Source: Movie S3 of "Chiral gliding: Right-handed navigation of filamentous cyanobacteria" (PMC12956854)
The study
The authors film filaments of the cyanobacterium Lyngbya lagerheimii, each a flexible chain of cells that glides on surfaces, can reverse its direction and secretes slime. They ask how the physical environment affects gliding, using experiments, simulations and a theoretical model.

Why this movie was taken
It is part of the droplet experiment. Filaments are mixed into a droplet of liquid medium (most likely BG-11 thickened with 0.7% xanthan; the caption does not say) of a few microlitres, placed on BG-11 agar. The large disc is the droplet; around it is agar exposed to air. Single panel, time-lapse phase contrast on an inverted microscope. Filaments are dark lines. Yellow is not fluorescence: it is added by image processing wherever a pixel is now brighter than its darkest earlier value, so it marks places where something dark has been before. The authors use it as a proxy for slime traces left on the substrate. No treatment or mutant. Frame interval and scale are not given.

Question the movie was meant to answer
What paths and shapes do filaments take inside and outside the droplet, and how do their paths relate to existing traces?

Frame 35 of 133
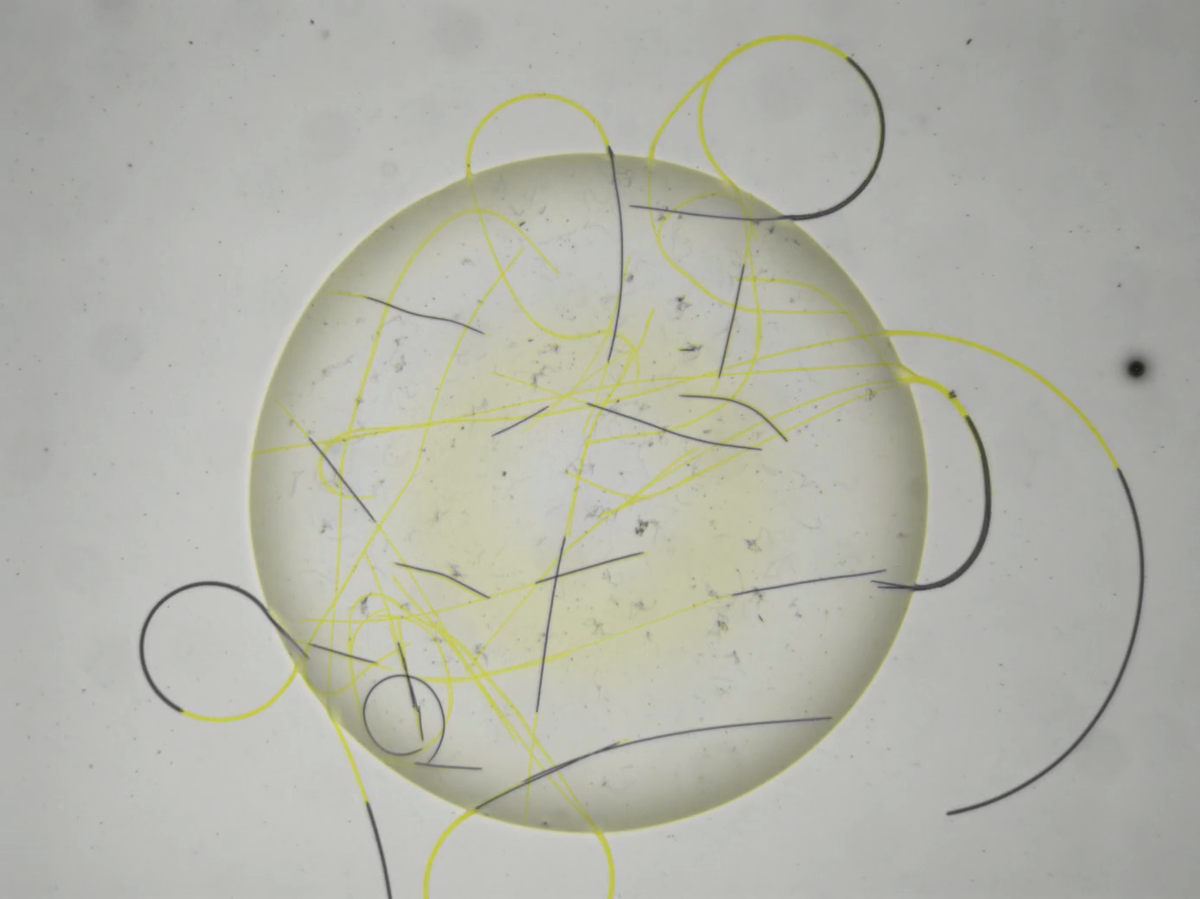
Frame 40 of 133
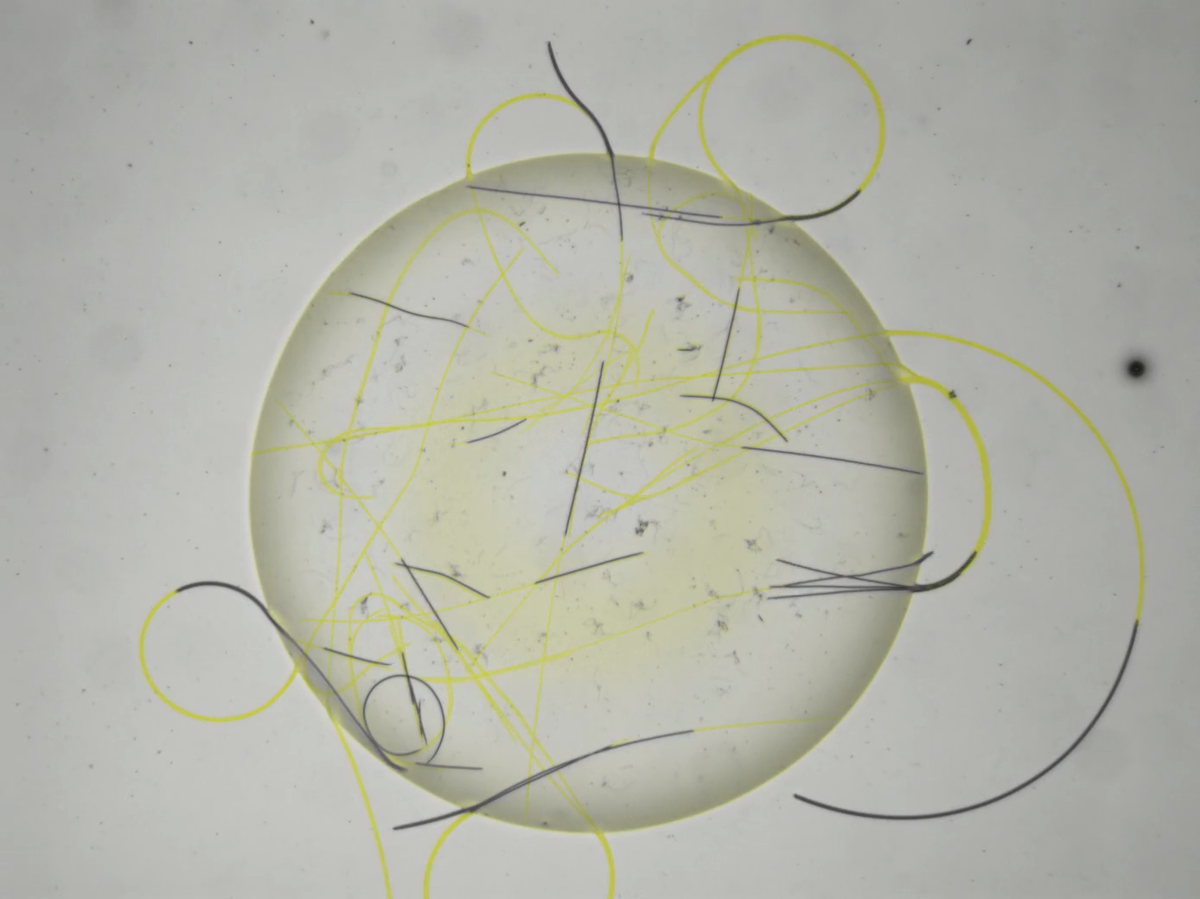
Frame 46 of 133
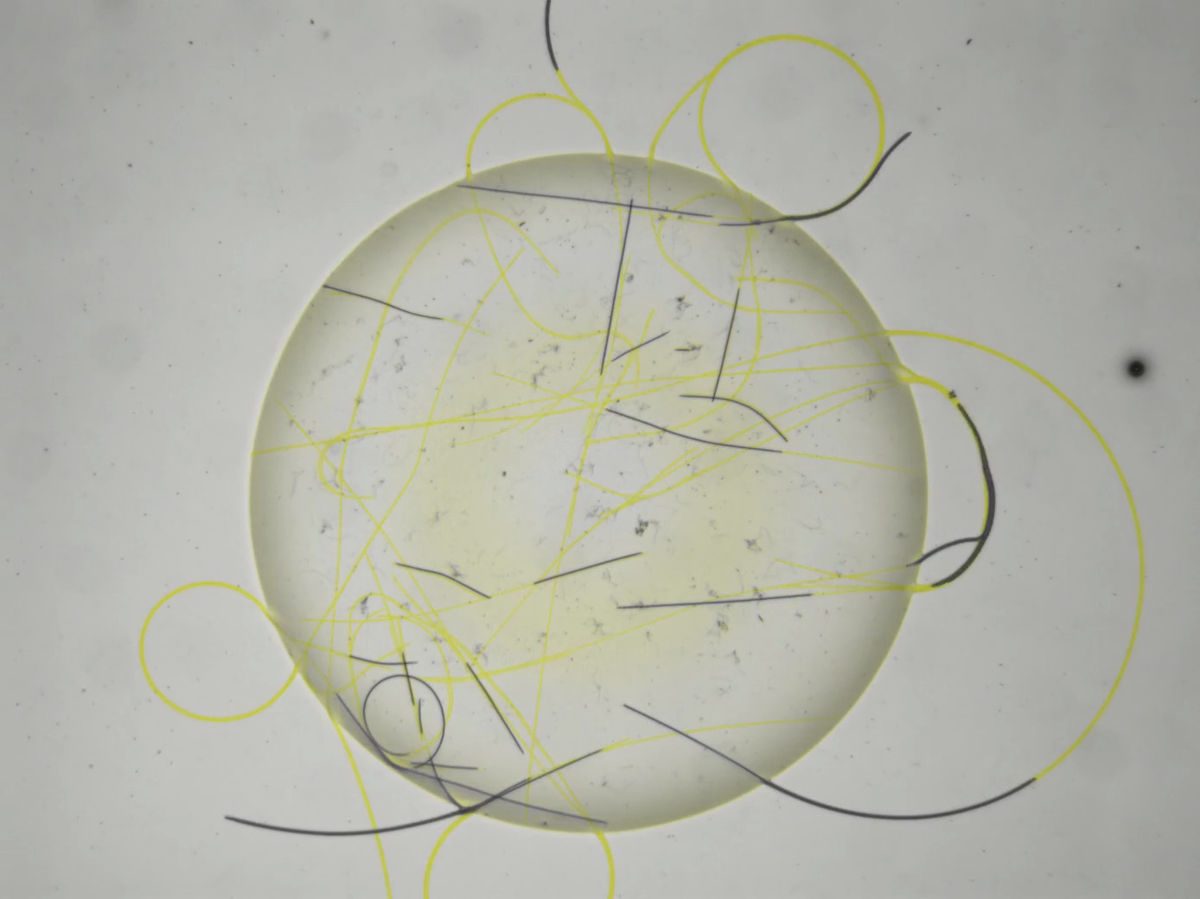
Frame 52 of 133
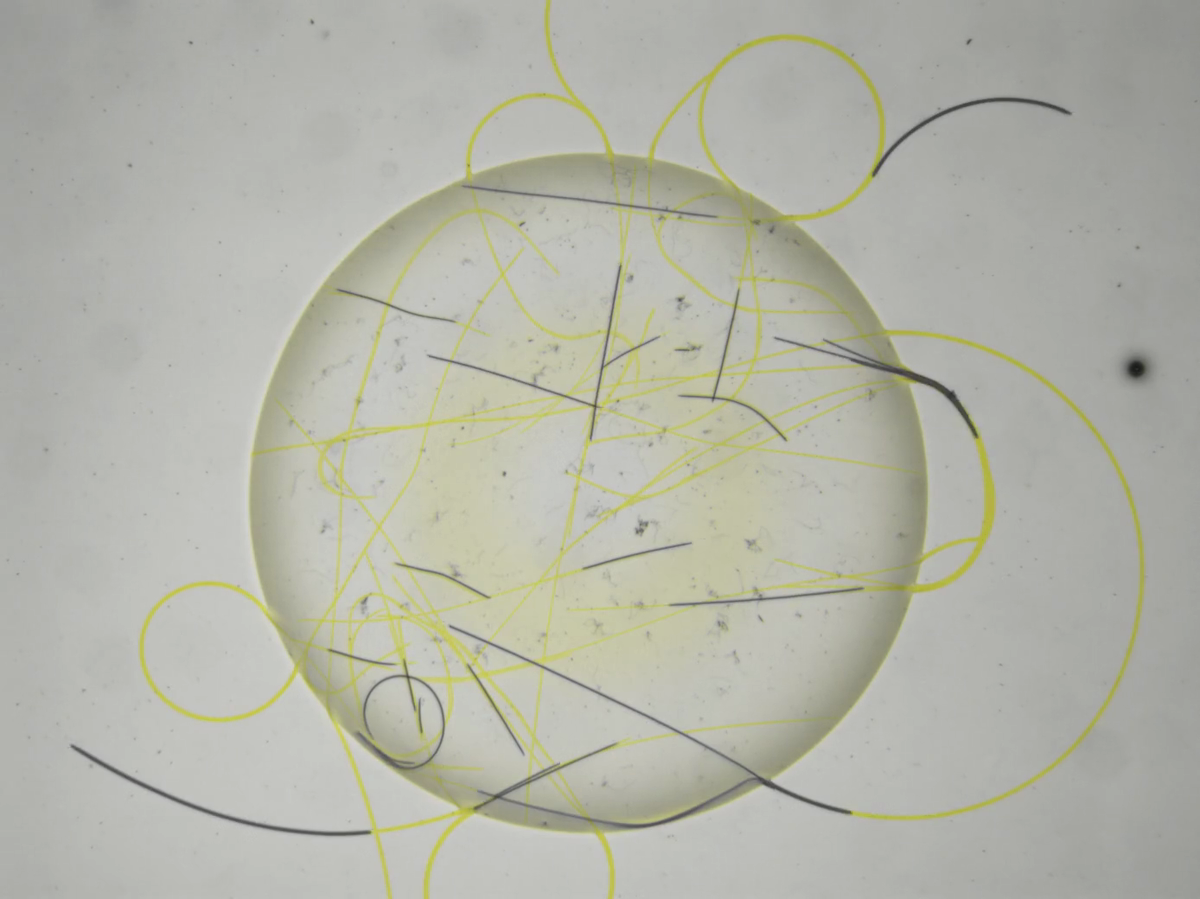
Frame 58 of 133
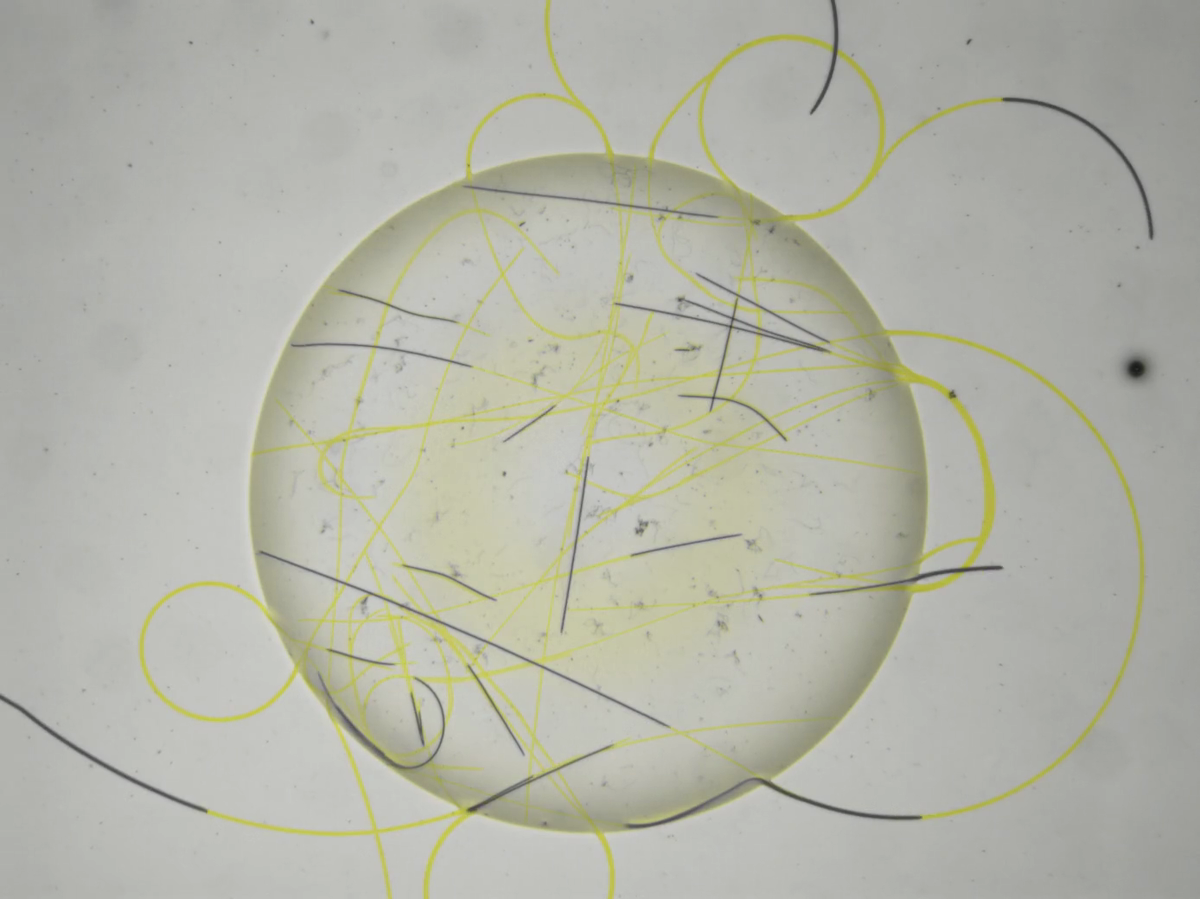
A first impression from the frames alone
Turning tightness may depend on which end leads: tight arc, wider arc after reversal, tight again after a second reversal. Seen: the formerly S-shaped filament first loops outside with a radius of about a fifth of the droplet's. It reverses in the liquid around frame 35, exits, and swings clockwise on an arc roughly twice as wide (frames 40-72, partly out of view). It reverses again around frames 73-76 and curls tightly clockwise (frames 80-87), close to its first radius. Two other filaments also widened after their first reversal: upper right from roughly 0.27 to 0.4 droplet radii, and lower margin from roughly a quarter to wider than the droplet. The turning sense stays the same; only its strength changes. Inference: the chain may not be symmetric end to end, so leading-tip shape, cell age or propulsion could set curvature for each polarity. Rotation-coupled steering alone predicts one radius for both directions. Alternatives: slow drying of the agar, since the first reversals all coincide with later time, or a local meniscus tightening the last curl close to the margin. Only one filament returns to its first polarity.

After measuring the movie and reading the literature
One gliding filament turned tightly, widely, tightly again
One gliding cyanobacterial filament, of three cited, clearly curved tightly, then more widely after reversing, then tightly again after reversing back; because turning tightness also drifts without any reversal, a link to which end leads is unproven.

The test this idea needs, many isolated filaments reversing repeatedly on comparable fresh agar, cannot be run on these movies. What follows rests on one filament with two reversals.

On air-exposed agar these filaments curve to the right whichever end leads. The first reader proposed that tightness depends on which end leads. For the main filament the pattern is real. Its first loop has a radius of 72 px. After it reverses inside the droplet and leaves its trace, fresh path measures 105, 125 and 131 px. After a second reversal, seen at frames 73-74, it curls at 60-64 px. It is out of view for part of the wide arc, but length, speed and return position fit one path. Drying alone would not reverse, and at 85-125 px from the droplet the passes still measure 71, 135-137 and 65 px.

The other two cited filaments do not add support. At upper right the filament that laid the small ring is not the one that reversed and made the large ring. That follower's own earlier path, about 143 px but with an interval of roughly 95-225, does not differ clearly from 147 falling to 127 px with the other end leading. At the lower margin the first loop is mostly outside the field and two filaments overlap.

Turning also drifts with no reversal seen, in three filaments: 428 to 721 px; 236-241 to 311 px, followed across the droplet by eye; and 26 to 39 px in S4. The first change in the main filament, 1.45-fold, lies within this range. The second, 2.2-fold, exceeds it and speaks against simple drift. In S4 a shuttling filament partly resembles the proposal (top about 90 px, bottom about 148, top 93-107), but each end visits a different place, the later top path is partly retraced, and its new portion fits 136 px.

So of three filaments with both ends measurable, one differs clearly, one does not, and one is confounded.

The paper shows this filament's first escape in Fig. 2D, remarks that radius can change on leaving a trace, and calls the filament symmetric; I found no comparison by leading end. Fluctuating curvature in gliding cyanobacteria is published (PMC11578882).

Seen: one filament alternated tight, wide, tight. Untested: why. Ordinary variation within a filament is the likeliest reading; end-specific steering remains possible at about 15%.

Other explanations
1. Each end has its own turning strength (reader's idea), about 0.15-0.2. Test needed: repeated reversals in many filaments; not available. For: A, 72 / 105-131 / 60-64, also at matched distance. S4 shuttling filament: top end about 90, bottom about 145-150 in the longer fits, top again 93-100, later 107-110. Against: much of the later top path is retraced, new path alone gives 136; the first top fit is wide (67-147); each end visits a different place; the follower shows no clear change.
2. Monotonic drying or ageing of agar: about 0.03 for A, because the radius tightens again. Not excluded as a contributor elsewhere.
3. Margin or meniscus alone: about 0.05. Contradicted at 85-125 px; possible for the last part of the curl.
4. Leaving its own slime trace changes curvature (the paper's remark for this filament): about 0.07 alone. Both later arcs follow departure from a trace, yet one is wide and one tight. Crossing a foreign trace near x=745 at frames 76-78 could have tightened the curl; untested.
5. Wrong identity off-field: below 0.05.

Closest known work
Nearest for the variation: PMC11578882 (passages opened), gliding filamentous cyanobacteria with smoothly curved paths whose curvature fluctuates (tau = 470 +/- 270 s); differs in mean curvature consistent with zero and no polarity test in the passages read. Nearest for the filament itself: PMC12956854 (source, opened), same filament, right turning with both ends, radius change on leaving a trace; differs in no comparison of radius by leading end. PMC12286601 (passages opened): Fluctiforma reversals, no clear head/tail dwell-time difference; no end-specific curvature in the passages. PMC11178357 and PMC4284469: search listings only. What is left as new: one filament's measured alternation through two reversals, a single case.

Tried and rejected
Rejected: off-field identity swap; stage drift; distance alone at 85-125 px; drying alone for A. Discarded fits: lead-in fits with mixed filaments (56% inliers), degenerate fits of the right-hand wide arc and the last large-ring part, S4 ring fits with high residual, S4 top-end fit over 15 degrees, R = 221, S4 bottom fit including debris, R = 45.
Not counted but possibly for the reader: a right-side filament leaving at frames 55-72 with R about 287-330 after emerging from a bundle of R about 128; the bundle held several filaments sharing a trace. S4's upper pair looked like one filament extending at both ends but is at least two parting. S9 too dense. S1 and S5-S8 not opened: legends describe Petri-dish gliding, soft-agar buckling, rotation and simulations.

